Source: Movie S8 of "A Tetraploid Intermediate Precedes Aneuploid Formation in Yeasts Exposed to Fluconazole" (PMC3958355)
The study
The authors expose the fungal pathogen Candida albicans, usually a diploid budding yeast, to the antifungal drug fluconazole, which blocks ergosterol synthesis, and follow cell shape, DNA content and division by flow cytometry and live microscopy.

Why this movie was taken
It is one of a set following how individual cells divide during fluconazole exposure. It shows one budded cell. Left panel: transmitted light, showing cell outlines. Right panel: fluorescence of the same field. The caption does not name the markers; from the companion movies and the matching figure they should be Tub1-GFP (green, microtubules, used to follow the spindle) and Nop1-RFP (red, nucleolus, used to follow nuclear division). Cells were held in a microfluidic chamber under flowing medium with 10 µg/ml fluconazole. The methods give z-stacks of five planes, 0.5 µm apart, every 5 min; the movie has 19 frames, but no clock or scale bar is visible in the frames supplied.

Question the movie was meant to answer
How do the spindle signal and the nucleolar signal behave, and where do they end up, as this cell divides?

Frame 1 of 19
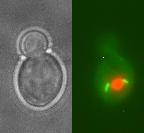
This is a budding *Candida albicans* cell, a mother joined to a smaller bud by a neck with no visible septum. Yeasts divide inside an intact nuclear envelope: spindle pole bodies embedded in it nucleate one bipolar spindle, which normally lines up along the mother-bud axis and elongates through the neck, so each compartment receives one nucleus and its nucleolus. Fluconazole blocks ergosterol synthesis and so disturbs membranes and growth; the experiment asks whether bud growth, spindle number and nuclear division stay coordinated under the drug.

Here the bud is well grown, yet it holds only diffuse Tub1-GFP, probably mostly unassembled tubulin, and no nucleolus. All the nuclear material we can track is near the middle of the mother: one large, rounded Nop1-RFP mass, with a short, separate Tub1-GFP bar on either side. The bars point in different directions: one lies within about 30° of the mother-bud axis, the other runs steeply across it. The simplest guess is two short spindles in one cell, which would mean extra spindle poles and probably extra DNA. They could instead be microtubules at the two poles of one spindle whose middle is hidden. A single nucleolar mass suggests one undivided nucleus, but two touching nuclei could look the same. Whether each bar elongates independently should decide this.

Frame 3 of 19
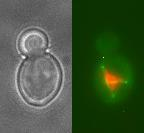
The cell has entered anaphase with what look like two spindles, both acting inside the mother and pulling on the same nucleolus. The two Tub1-GFP bars first lengthen only a little, then elongate sharply in the last step. One now runs along the side of the Nop1-RFP mass, between a tubulin spot nearer the neck and one deep in the mother; the other crosses the mass to a third spot at the mother's side. This separate elongation argues against the earlier idea that the bars were two ends of one spindle.

The nucleolus is drawn from a sphere into a triangle whose corners point toward the three spots, probably because rDNA-bearing chromosomes are attached to poles of both spindles within one shared or closely joined nucleus. A fourth pole may be hidden where the spindles meet, but a true tripolar spindle remains possible. The bud still has no nucleolus.

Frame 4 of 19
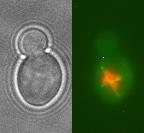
The mother now appears to hold two complete bipolar spindles crossing through one nucleolar mass, which favours four poles over the tripolar spindle left open earlier. One Tub1-GFP line runs from the spot near the neck to the one deep in the mother. A second, shorter line crosses it, from the mother's side to a faint new end on the opposite side, probably the fourth pole that was hidden before.

The Nop1-RFP mass has changed from a triangle to a four-armed star, with arms along both lines. Probably each spindle is pulling rDNA-bearing chromatin toward both its poles, while the unseparated middle still holds the mass together. The long spindle has tilted but hardly lengthened, so this step is mostly rearrangement and chromatin stretching. Two nuclei pressed together remain possible. The poles are all still in the mother, and the bud has neither spindle nor nucleolus.

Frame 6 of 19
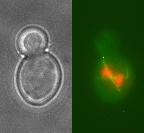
The nucleolus is now splitting, and the split is happening entirely inside the mother. The star first collapsed into a rod along the long spindle, then parted into a bow tie: two Nop1-RFP lobes, one toward the neck and one deeper, joined at a narrow waist where the Tub1-GFP lines cross. The long spindle has barely lengthened, so rDNA-bearing chromatin is probably moving toward existing poles and recoiling as its connections give way, rather than being carried apart by fast spindle elongation.

Each lobe lies between neighbouring ends of the two crossing lines. Two spindles could therefore be sorting their chromatin into two shared masses instead of four, though lobes overlapping in depth could look the same. The second spindle was hard to see while the nucleolus was rod-shaped, so its continuity is less certain. A new thin Tub1-GFP filament lies along the mother's side cortex, next to the deeper lobe. It is probably a cytoplasmic microtubule, and it is on the side where the second spindle's first-seen pole lay, so it may come from that pole rather than from the fainter one opposite. The bud still has no nucleolus or spindle.

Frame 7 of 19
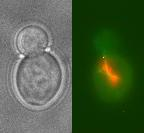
The nuclear material is shifting toward the neck while its two nucleolar masses stay linked, so the split seen in the last step is not finished. The neck-side Nop1-RFP lobe has stretched into strands on either side of the Tub1-GFP line and now reaches almost to the neck. A faint extension of that line goes further, through the plane of the neck and just into the bud, ahead of any nucleolar signal. Probably this is a cytoplasmic microtubule on which cortical motors draw the neck-side pole toward the bud, with nucleolar chromatin trailing along the spindle. The deeper lobe has followed a little and kept its angular shape, and Nop1 signal fills much of the former waist. The cell's focus also changed, so some of the apparent rejoining could come from lobes overlapping in depth.

The second spindle can no longer be traced as one line: a faint tubulin spot remains beside the neck-side lobe and a short branch of Tub1 signal enters the deeper lobe, but overlap with the nucleolus leaves that branch uncertain. The filament along the side cortex is gone. The unmoving sharp point near the neck is a camera artefact; the neck-side pole is a separate structure. The bud still has no nucleolus.

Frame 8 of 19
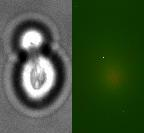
Spindle and nucleolar behaviour cannot be read at this step, because the whole cell has dropped far out of focus. The loss of the Tub1-GFP lines and the two Nop1-RFP lobes therefore should not be taken as spindle disassembly or nucleolar breakdown. Both compartments blur at once, and the transmitted-light outline changes with them, which a mitotic event would not do.

What survives is coarse. Mother and bud are still joined at the neck. The remaining Nop1-RFP haze is centred in the mother, around where the deeper lobe lay, with none evident over the bud, so most of the nucleolar material has probably stayed in the mother. A small amount entering the neck would be invisible here. The point near the neck stays sharp while everything else blurs, which confirms it is a camera artefact and not a spindle pole. Whether the lobes have separated, and whether the second spindle persists, must wait until focus returns.

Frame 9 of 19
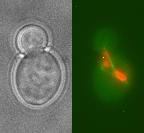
The two nucleolar masses have now separated, and the neck-side one is starting to enter the bud. With focus restored, a dark gap lies between the Nop1-RFP lobes, bridged only by a thin Tub1-GFP line. That line runs from the deeper lobe, alongside the stretched neck-side lobe, to a tip just inside the bud. The tip of the Nop1 signal reaches the plane of the neck, but most of that lobe is still in the mother.

This looks like late anaphase on one long spindle: midzone sliding probably separates the poles while cytoplasmic microtubules draw the leading pole into the bud. The leading lobe is drawn out, as expected if its chromatin trails behind the pole, while the deeper one is compact and lies toward the mother's side cortex.

The second spindle is not resolved; only a faint tubulin spot remains at the rear of the neck-side lobe. It may have disassembled, merged with the main bundle or left focus, so two lobes cannot yet be equated with two nuclei.

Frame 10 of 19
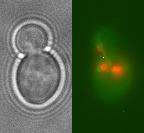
The neck-side nucleolar lobe has divided: part of it has passed into the bud and the rest has stayed behind, so the cell now holds three Nop1-RFP masses, two in the mother and one just inside the bud. The bud's mass is smaller and much dimmer, either because it received less rDNA or because it lies in a different focal plane, since focus has shifted again. The deeper mass has been drawn toward the neck, so the mother's two masses now lie almost level.

The idea from frame 6 that chromatin was being sorted into two shared masses now looks too simple, because the neck-side lobe evidently held material bound for different places. Probably one pole of the long spindle drew its share through the neck, while a pole of the second spindle kept the other share in the mother. A faint Tub1-GFP spot still flanks that retained mass, which fits. The long spindle persists as a thin Tub1-GFP thread through the neck, and tubulin continues past the bud's mass along the bud's side, probably a cytoplasmic microtubule leading the pole. Only the thread's stretch within the mother has faded, which could be defocus or thinning. A fourth mass could be hidden within the brightest one.

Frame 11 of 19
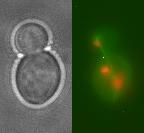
The long spindle is now driving anaphase B through the neck, carrying one nucleolar mass into the bud and pushing another deeper into the mother. The distance between these two Nop1-RFP masses has grown by more than half, while the third, between them, has barely moved. A thin Tub1-GFP thread runs back from the bud's mass through the neck and passes beside the middle one, about as distinct at the neck as in the last step, so the spindle has stayed intact while it lengthened.

A tubulin spot lies on the bud mass's leading side, as expected for a pole pulling its chromatin behind it. That mass has also become compact, probably because its stretched rDNA has recoiled.

The middle mass's independence supports the idea that it belongs to the second spindle, although the tubulin beside it is now too faint to show an attachment. The deepest mass looks broader and dimmer, which could mean defocus or two overlapping masses, so a fourth share remains unresolved.

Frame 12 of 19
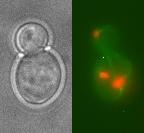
The bud's nucleus is being drawn to the far part of the bud, while two nucleolar masses stay in the mother, so the division is still two-to-one. The bud's Nop1-RFP mass has moved well away from the neck to near the side cortex. The deepest mass has hardly shifted, so nearly all the new separation comes from the bud end. The middle mass has slipped slightly deeper, away from the neck, which makes its delivery to the bud less likely.

A thin Tub1-GFP filament now curves from the bud's mass along the bud cortex, and a short one runs from the deepest mass toward the mother's rear. These are probably cytoplasmic microtubules on opposite outer poles, able to pull or anchor the nuclei. Only a faint trace of the long spindle remains near the neck, so its midzone may be thinning or disassembling, although focus has changed again.

The deepest mass is compact and the brightest; it could hold two shares, but no fourth mass is resolved.

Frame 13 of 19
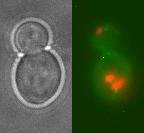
The cell appears to be leaving anaphase: the outward movement has nearly stopped, and the two nucleolar masses in the mother are coming together. The bud's Nop1-RFP mass stays near the cortex, and its distance from the deepest mass has barely grown. The middle mass, however, has moved deeper and now touches the deepest one, with a notch still between them.

Any spindle holding these two mother masses apart must therefore have weakened or disassembled. The long spindle is no longer a continuous line; a faint Tub1-GFP patch at the neck may be its midzone remnant. Tubulin spots persist beside the bud's mass and behind the deepest mass, probably poles with short cytoplasmic microtubules.

The mother masses could be relaxing together inside one shared nuclear envelope, or they could be separate nuclei drawn close by microtubules. Contact is not fusion, and overlap in depth could mimic it, but it raises the possibility that the mother retains both shares in one nucleus.

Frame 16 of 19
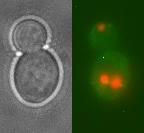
The cell has finished its nuclear movements and is settling into a two-to-one outcome: two nucleolar masses in the mother, one in the bud. The mother's Nop1-RFP masses did not merge after touching. They parted slightly in the first step, then rounded up and held a steady spacing, which weakens the frame 13 suggestion that they were coming together. Two nuclei now look more likely, although one nucleus with two nucleoli cannot be excluded without an envelope marker.

The bud's mass has also rounded, near the bud tip, and remains much dimmer, so the rDNA may be unequally shared or that nucleus may lie out of focus.

The Tub1-GFP patch at the neck is gone, and no line links any of the masses, consistent with spindle disassembly at mitotic exit. A tubulin spot has shifted from behind the deepest mass to its cortex-facing side, probably a pole turning with its nucleus on cytoplasmic microtubules. The diffuse tubulin dips at the neck, but a similar dip was present before the spindle entered it, so this probably reflects the constriction itself. No clear septum is visible, and cytokinesis remains unproven.

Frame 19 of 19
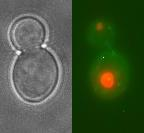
The mother's two nucleolar masses have come together into one, so the division ends with one nucleolus in each compartment, not the two-to-one outcome I proposed at frame 16. The Nop1-RFP masses first touched, then formed an oval without a notch, and finally became a nearly round body covering about the area of both. That favours coalescence over one hiding behind the other. Nucleoli sharing one nucleoplasm can merge, so they were probably in one nucleus all along, or in two that fused; no envelope marker tells which. In other fluconazole-treated cells, pairs of nuclei are reported to collapse into one tetraploid nucleus [PMC3958336].

The bud's mass stays small and dim through several focus changes, holding well under a tenth of the displayed Nop1 signal, so it probably received less nucleolar material. If chromosomes followed, the mother probably kept more than half the genome and both daughters could be aneuploid, but Nop1 does not count chromosomes.

Tubulin spots, probably poles, remain beside both masses. A faint Tub1-GFP strand now appears to cross the neck, probably cytoplasmic microtubules. If it does pass through, the neck is still open, and there is no sign of completed cytokinesis.

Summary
Budding yeast divides its nucleus inside an intact envelope, normally using one spindle to send one share of chromosomes through the neck. Times assume 5-min intervals, with frame 1 at 0 min. This drug-exposed cell began with one nucleolar mass and two separate Tub1-GFP bars, all in the mother. By 10-15 min the bars had elongated into what look like two crossing spindles, pulling the nucleolus first into a triangle and then into a four-armed star. It became a two-lobed mass by 25 min; a tubulin line reached through the neck at 30 min, and the lobes separated by 40 min. At 45 min the neck-side lobe divided: one part entered the bud and the other stayed behind. The long spindle then carried the bud's share away from the neck (50-55 min), and by 75 min no spindle line linked the masses. The two mother masses touched, parted and finally coalesced at 85-90 min, leaving one large nucleolus in the mother and one small, dim one in the bud. Cytokinesis was not seen.

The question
The movie answers the question partly. The spindle signal starts as two bars that lengthen separately and cross in one nucleolar mass (frames 1, 3 and 4), best explained by two spindles, although the fourth pole is faint. After frame 6 the second spindle cannot be traced as a line, but a tubulin spot, probably one of its poles, stays beside the nucleolar share kept near the neck (frames 7-10). One long spindle reaches through the neck, then disappears (frames 9-16), leaving probable pole spots in both compartments. The nucleolus is pulled in several directions, resolves into three masses, two in the mother and one in the bud (frames 10-16), and ends as one in each compartment (frame 19). The nucleolar endpoint is clear. Pole number, nuclear number and chromosome content are not, because focus drifts and neither envelope nor DNA is labelled.

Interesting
1. The daughters' nucleoli are unequal. The bud's Nop1-RFP mass holds only about 5-8% of the displayed signal through several focus changes, against nearly half in the undrugged companion cell (Movie S2) and about half in a two-spindle cell whose spindles both entered the bud (Movie S7). It is also below the quarter expected if four poles shared rDNA equally, so the mother may retain most of the rDNA, and perhaps extra chromosomes. I am confident of the Nop1 asymmetry, less so of its exact size (depth can dim the bud, and the mother's signal is near display saturation), and unsure about the DNA. Labelled histone, tagged chromosomes or sequencing of separated daughters would test it.

2. The mother's two nucleolar masses coalesce. They may have shared one nucleus throughout, or two nuclei may have fused, either of which could build a polyploid mother; collapse of paired nuclei into one tetraploid nucleus is reported in other fluconazole-treated cells [PMC3958336]. Coalescence is likely; its route is unknown. A nuclear envelope marker, or photobleaching one mass's nucleoplasm, would distinguish these.

3. The bud enlarges through anaphase, becoming about a quarter wider by 60 min, and then its growth nearly stops, while the mother hardly changes. Growth may therefore be directed to the bud until about when the spindle disassembles, which suggests that bud growth and mitotic exit are still linked in this cell. I am moderately sure, since focus alters the outlines. Volume measurements with a cell-wall stain and a polarity marker, with and without drug, would test it.

